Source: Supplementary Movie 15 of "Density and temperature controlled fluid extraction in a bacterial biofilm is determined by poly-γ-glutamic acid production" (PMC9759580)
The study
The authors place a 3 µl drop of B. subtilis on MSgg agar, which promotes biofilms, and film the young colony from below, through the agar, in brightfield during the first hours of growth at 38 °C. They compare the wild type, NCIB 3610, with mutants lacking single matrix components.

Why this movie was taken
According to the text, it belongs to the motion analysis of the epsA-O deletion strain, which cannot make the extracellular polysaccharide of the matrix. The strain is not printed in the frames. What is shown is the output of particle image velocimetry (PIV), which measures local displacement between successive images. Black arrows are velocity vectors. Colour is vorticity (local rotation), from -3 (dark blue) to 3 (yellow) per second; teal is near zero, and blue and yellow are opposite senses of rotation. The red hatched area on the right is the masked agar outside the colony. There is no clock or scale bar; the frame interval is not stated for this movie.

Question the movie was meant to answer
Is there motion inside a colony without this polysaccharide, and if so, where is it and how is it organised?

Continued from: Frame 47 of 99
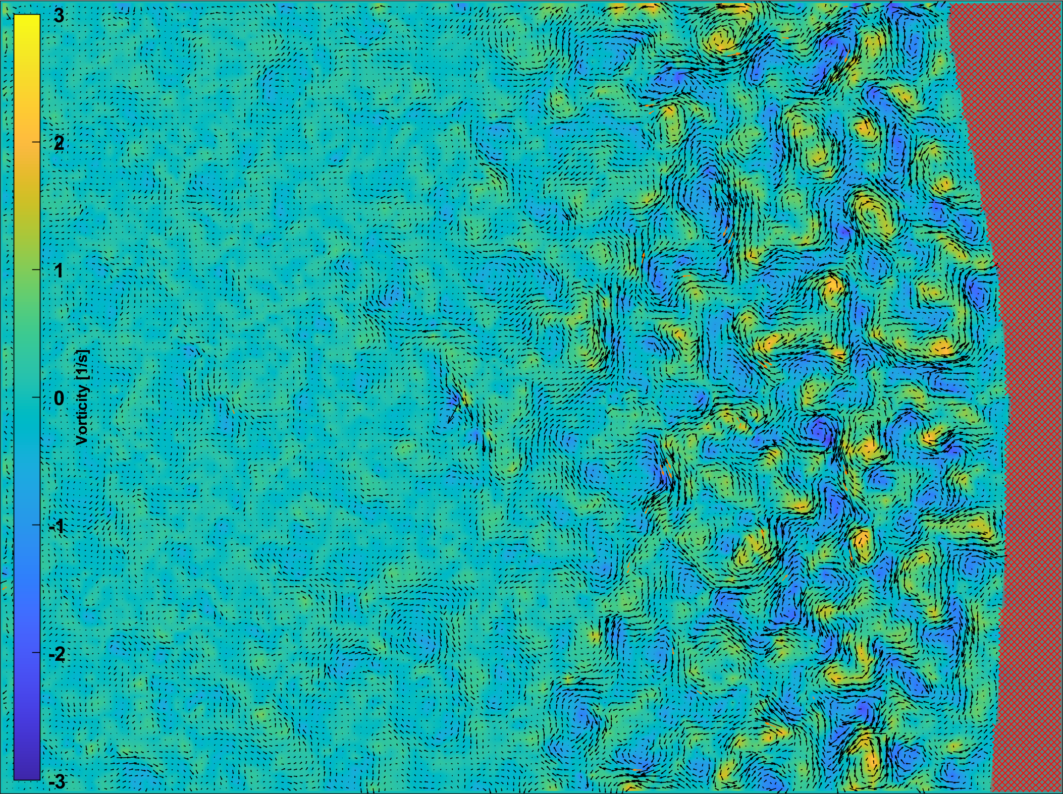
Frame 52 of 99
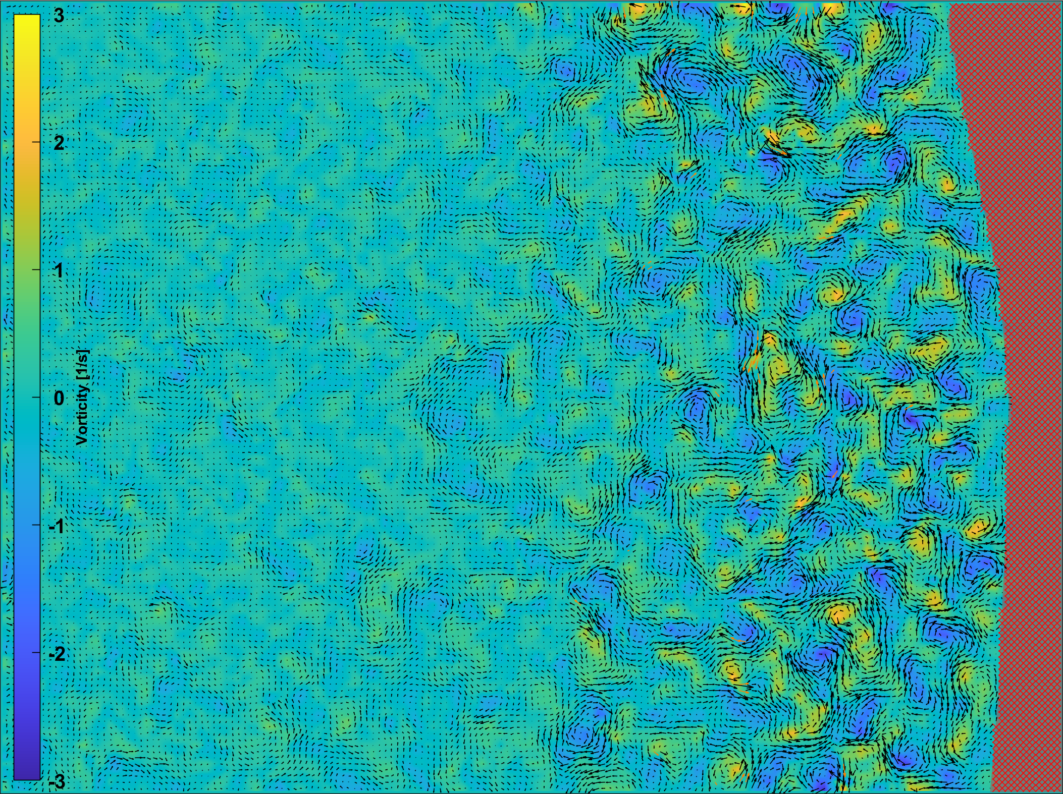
The outer-zone swimmers remain in statistically steady turbulence, with individual flows changing inside a band of stable width. The surviving mid-band vortex still holds its place but weakens after about three strong images, while an opposite-sense whirl grows beside it. Just inward, cells turn a compact vortex into a long, broad loop over the last three or four images, with fast streams along its sides. Probably neighbouring rods fall into line with those streams and extend the loop, since cells themselves move only a few micrometres in this time; interpolated vectors at one end make its shape there uncertain.

At the margin, the stretched vortex ends as a compact spot with a separate same-sense swirl inward of it, so shear may have pinched it in two.

In the lower inner fringe, a vortex persists throughout, so some fringe activity is sustained instead of flickering. In the interior, the stream from the opened ring lasts one or two more images with a small counter-rotating swirl on its inward flank, and cells near that site later form a weak, wide curved flow. This again suggests that some interior cells can move, while most remain nearly still.

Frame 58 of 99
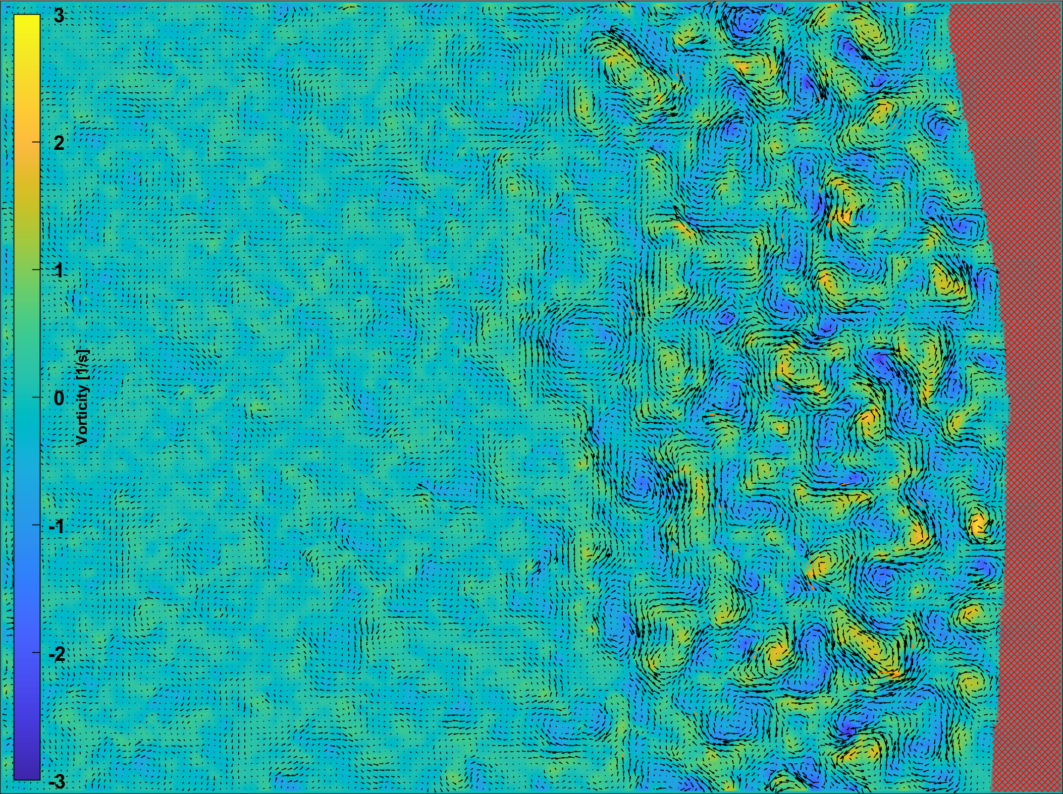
The outer-zone swimmers keep the turbulence steady, but cells at the inner fringe now build swirls that are broader and slower than those near the margin. Around one small vortex at the inner edge of the band, they widen the circulation over about four images, and streams then shear it into an irregular patch. Just inward, cells start a second, weaker and wider whirl in the last two images. With the earlier broad loops there, this hints that swirl size varies with depth, perhaps with cell density, cell length or layer thickness. Thickness is a good candidate, because vortices in other B. subtilis-like bacterial suspensions widen as the fluid layer deepens (PMC11481389), so one fixed scale looks too simple.

The long mid-band loop shrinks within about two images to a compact whirl that lasts a few more, then loosens. Higher up, an opposite-sense, elongated vortex replaces one at the inner fringe. One margin vortex stays near its place, again consistent with a sheltering edge.

The wide interior flow sharpens into a brief oblique stream reaching toward the inner fringe, then dies out, so interior motion is not self-sustaining there.

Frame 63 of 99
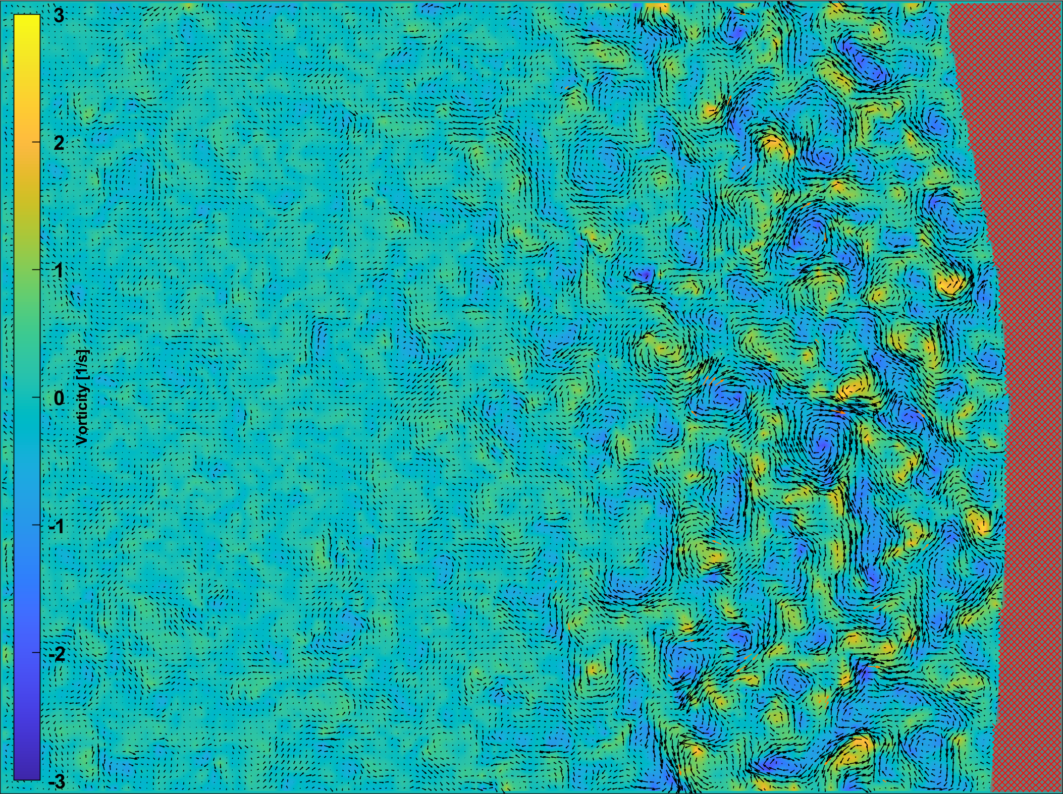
The outer-zone swimmers assemble two broad, fast vortices in the middle of the band, so large swirls are not confined to the slower inner fringe; any growth of swirl size with depth is an average trend, not a rule. Near mid-height, cells draw an opposite-sense swirl into an oblique lane over about three images. Just below that lane a small whirl then widens into a strong, nearly round loop, while the lane shortens to a compact spot on its rim. Probably the lane's fast stream drags the rods beside it into rotation; they need not travel into the loop, since a cell moves only a few micrometres while it forms. Interpolated vectors there make the peak uncertain. A second broad loop forms higher up.

Two margin vortices keep their places, but so does one well inside the band, so lasting swirls do not require shelter from the edge.

At the inner fringe, cells abandon both broad swirls and the elongated vortex within two or three images, then build a weak whirl and a curved stream elsewhere. The deeper interior stays nearly still.

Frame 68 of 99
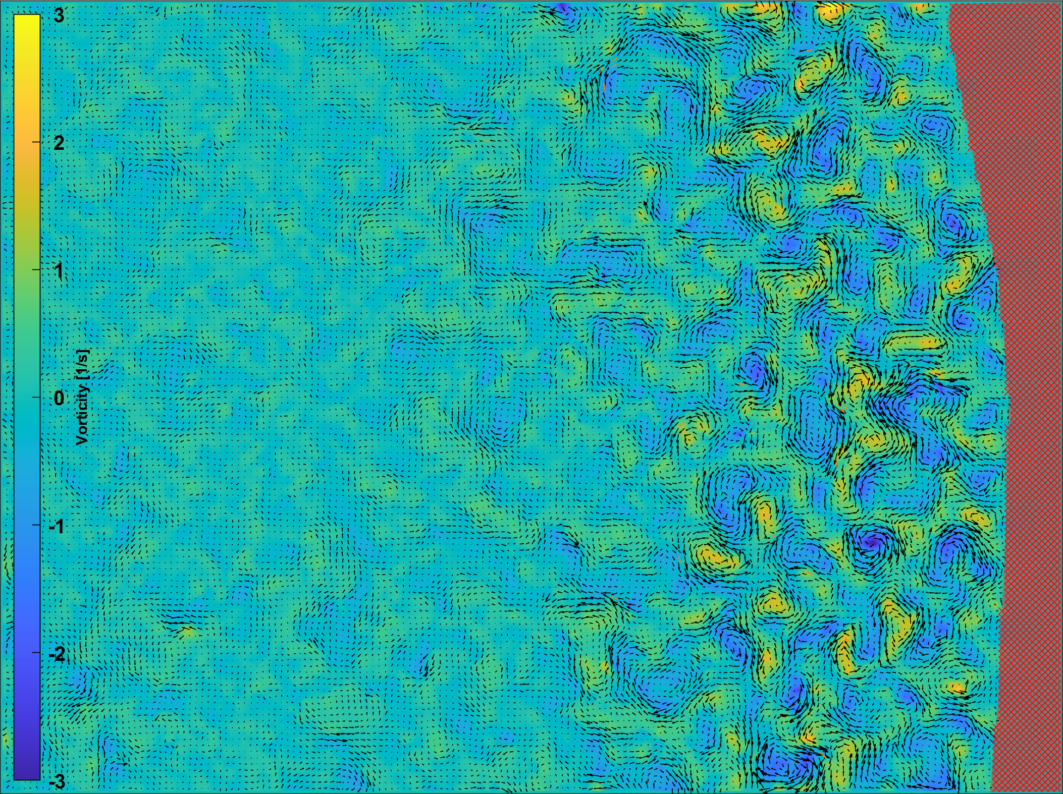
The outer-zone swimmers dismantle the two broad mid-band vortices but at different rates. The lower loop keeps turning for about four images beside its compact opposite-sense partner, then narrows into a weaker, elongated patch as a fast oblique stream grows on its margin side. The higher one breaks up sooner, and an opposite-sense swirl appears nearby.

Below the lower loop, a long lane breaks into a compact vortex that tightens until it approaches the far end of the scale. Probably the lane's alignment becomes unstable and opposed streams now pass close on either side, giving a smaller, faster turn; unstable lanes may thus seed vortices as well as dissolve.

Toward the inner side of the band, one vortex stays put throughout and strengthens late in the interval, further evidence that persistence needs no edge.

In the lower inner fringe, cells build a broad, slower loop that lasts about three images, while the weak whirl higher up disappears. The active band does not widen, and the deeper interior stays nearly still.

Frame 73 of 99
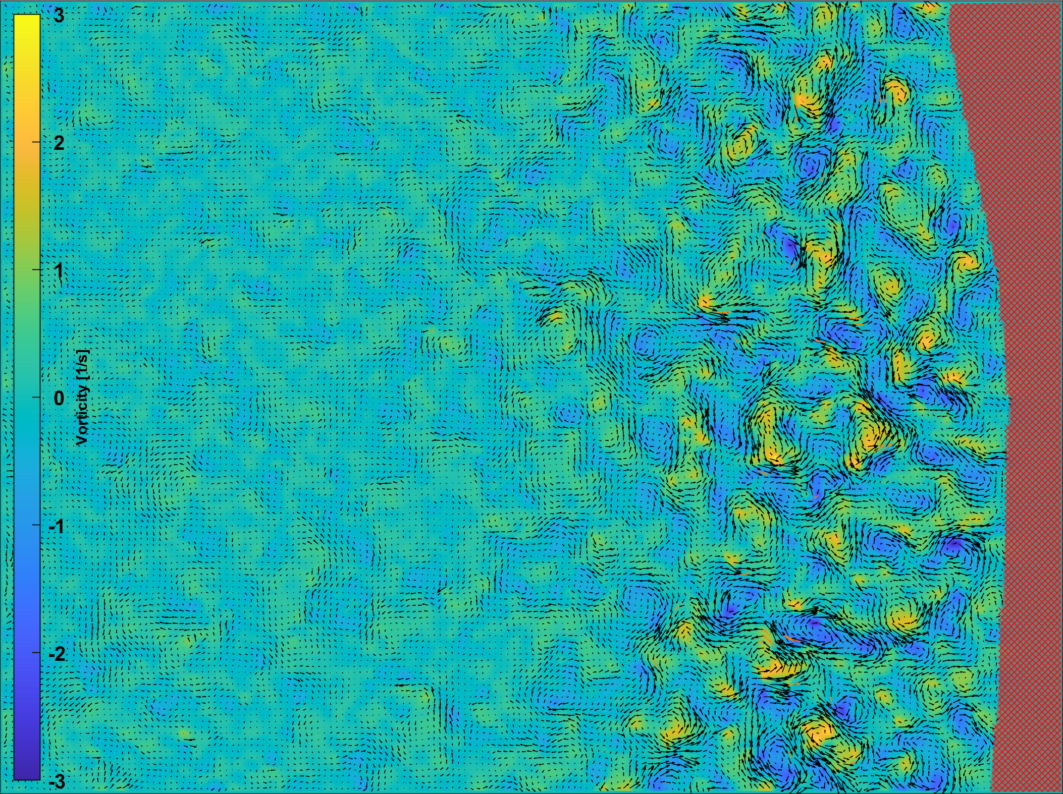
The outer-zone swimmers keep making vortices at the flanks of strong streams. Beside a fast stream near the mid-margin, scattered rotation joins into a long branched strip within about two images, then gathers into a broad curved vortex. A second one of the same sense forms just inward in the last two images. Probably the stream drags the crowded rods on its flank into a shared turn; at these rotation rates 0.2 s turns them only slightly, so mutual alignment must do much of the work. Interpolated vectors there make the peak uncertain.

The very intense vortex that curled from a lane stays strong for one more image, then fades, so tight spin does not bring long life. The stationary vortex on the inner side of the band also dissolves after about three images, while one near the margin holds its place and ends stronger. This again favours a sheltering edge, without proving it.

Lower in the band, cells build an elongated vortex with a compact opposite-sense partner in about three images; the partner then flattens.

At the lower inner fringe, the broad loop disappears; at mid-height, a long stream shortens into a small bend. The deeper interior stays nearly still.

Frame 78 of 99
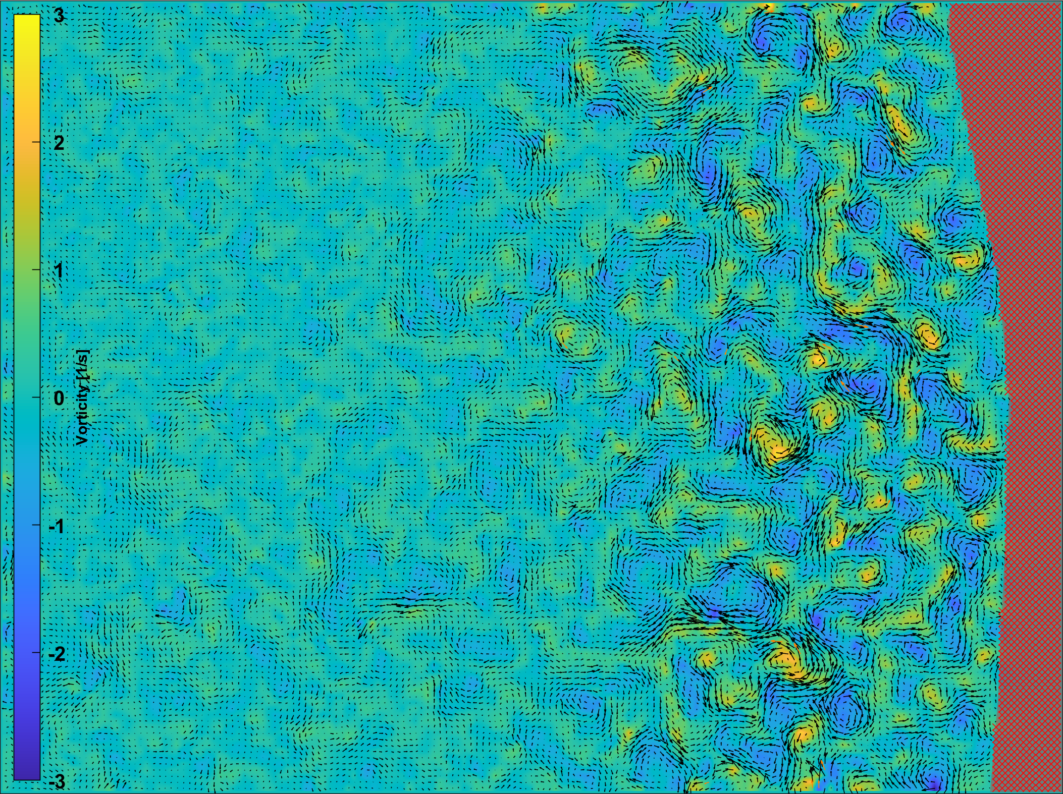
The outer-zone swimmers now keep one strong stream running while they rearrange the vortices on its flanks. Lower in the band, the elongated vortex reported last time fades within about three images, but its flattened partner rounds up at the stream's margin-side end and stays strong. A broader opposite-sense loop then builds on the stream's other flank. Both loops turn with the stream between them, so aligned rods there probably drive both. This revives the shared-drive idea for this pair, although some vectors look interpolated.

Near mid-height, the broad vortex closer to the margin breaks up within about two images. The one just inward loosens, then gathers into a compact whirl, so cells can restore a disrupted swirl. Nearer the margin, they stretch another vortex into a curved stream around an opposite-sense core, while a small edge vortex persists.

At the inner fringe, a bent stream gives way to a weak whirl. Deeper cells make only a brief, isolated stream; most remain nearly still.

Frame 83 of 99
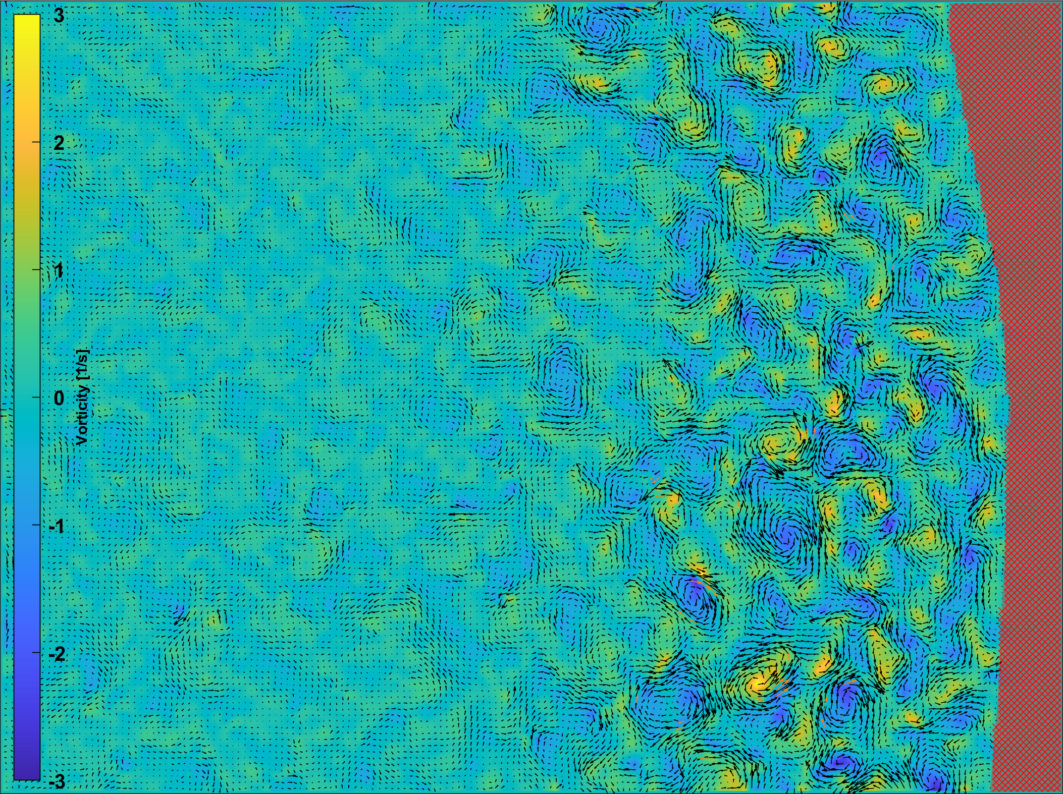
The outer-zone swimmers dissolve the pair flanking the lower stream, and its loops fail separately. One has largely collapsed by the next image, while the other recovers briefly and then breaks into patches. A new strong vortex of the second loop's sense forms nearby in the last two images, so the shared stream gave only brief mutual drive.

The compact mid-band whirl keeps turning for about four images, then loosens. Meanwhile, cells just below it widen a small opposite-sense swirl into a broad loop over the last four images, and another opposite-sense swirl grows on its margin side. Probably the older whirl's rim streams drag neighbouring rods into counter-rotation, passing order on before it weakens. Farther inward, another vortex of the loop's sense builds over about three images and is strongest in the last. Its rotation is probably real, because it was already turning before the surge, but interpolated vectors leave its final peak uncertain.

At the mid-height inner fringe, cells replace the weak whirl with an elongated loop turning the other way in nearly the same place. Local position therefore does not fix rotation sense. The deeper interior stays nearly still.

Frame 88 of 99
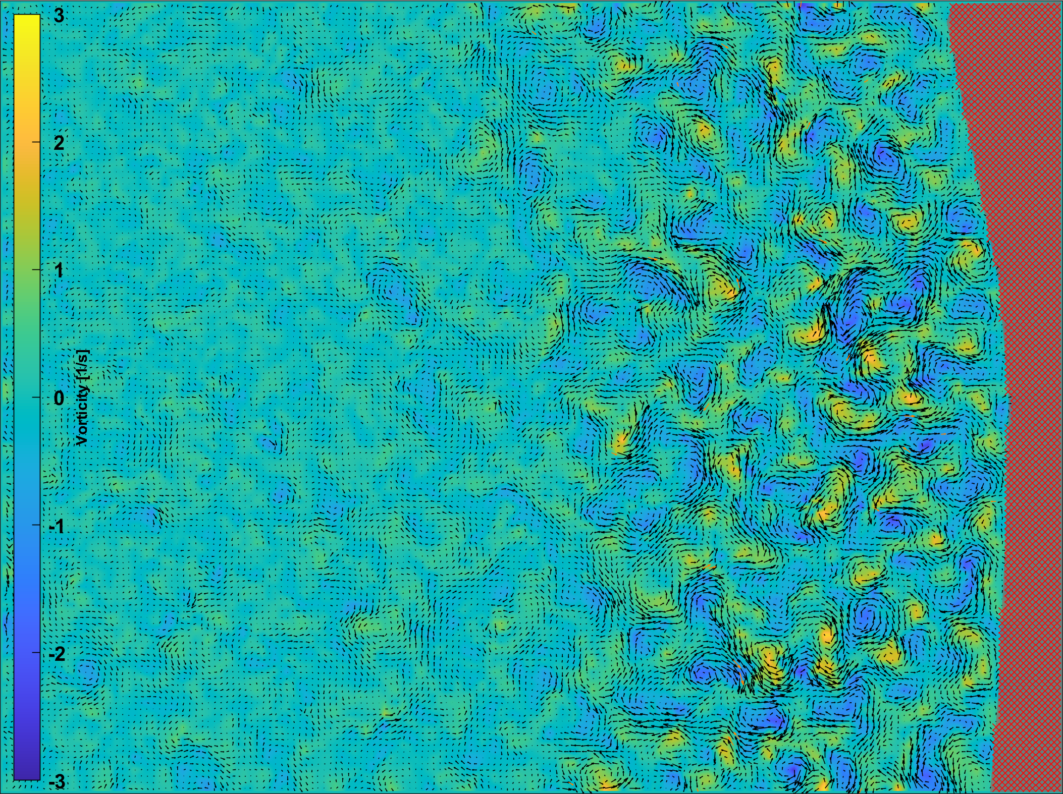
The outer-zone swimmers replace the broad mid-band loop with rotation of the opposite sense. The loop keeps turning for about two more images, then breaks into patches, while cells on its margin side gather small swirls into an elongated counter-rotating vortex. Probably its rim streams drag neighbouring rods into that turn, again passing order on as it fails.

The intense inward vortex weakens within one image but does not disappear. Cells there keep turning in the same sense with fluctuating strength, recover twice and are weaker again at the end. So rotation at that site was real and lasted for several images, although its single-image peaks are unreliable.

Near the mid-margin, cells organise a lane-like vortex with opposite-sense swirls on both flanks, a meshed trio that lasts about three images. A strong vortex lower in the band holds its place until it shrinks at the end, as does one near the upper margin, which does not weaken.

At the mid-height inner fringe, the elongated loop fades within two images. Higher up and closer to the band, a fast stream with paired swirls forms in the last two. The deeper interior remains nearly still apart from a weak swirl seen only in the last image.

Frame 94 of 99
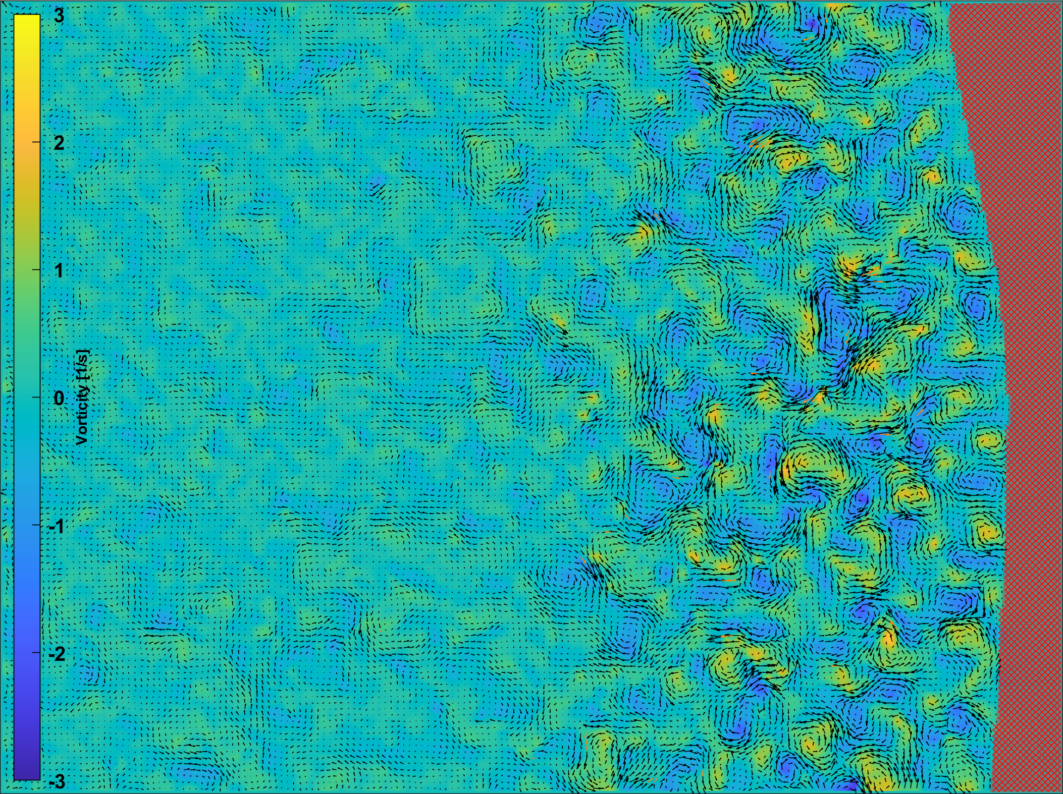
The outer-zone swimmers now build a broad vortex by bending a narrow one. In the lower mid-band, an elongated vortex links with a same-sense spot above it into a crescent over about three images. It then curls over, loses its lower tail and ends as a wide, strong loop. The whole change takes about half a second, in which cells move only a few micrometres, so probably neighbouring groups join an existing turn one after another; lanes can thus lead to large turns as well as the tight one seen earlier. A same-sense vortex on its margin side survives throughout but changes shape repeatedly.

The lane-like vortex near the mid-margin weakens, then recovers within about two images as a fast oblique stream strengthens along its flank. The flanking opposite-sense swirls are again visible, so this meshed arrangement can be rebuilt after disruption. Lower down, a steady vortex tightens, then shrinks as an opposite-sense neighbour strengthens.

At the upper inner fringe, cells keep a weak, broad loop turning, while the fast stream and its paired swirls break up. The weak interior swirl lasts a few images, so it was probably real motion, then fades. The deeper interior remains nearly still.

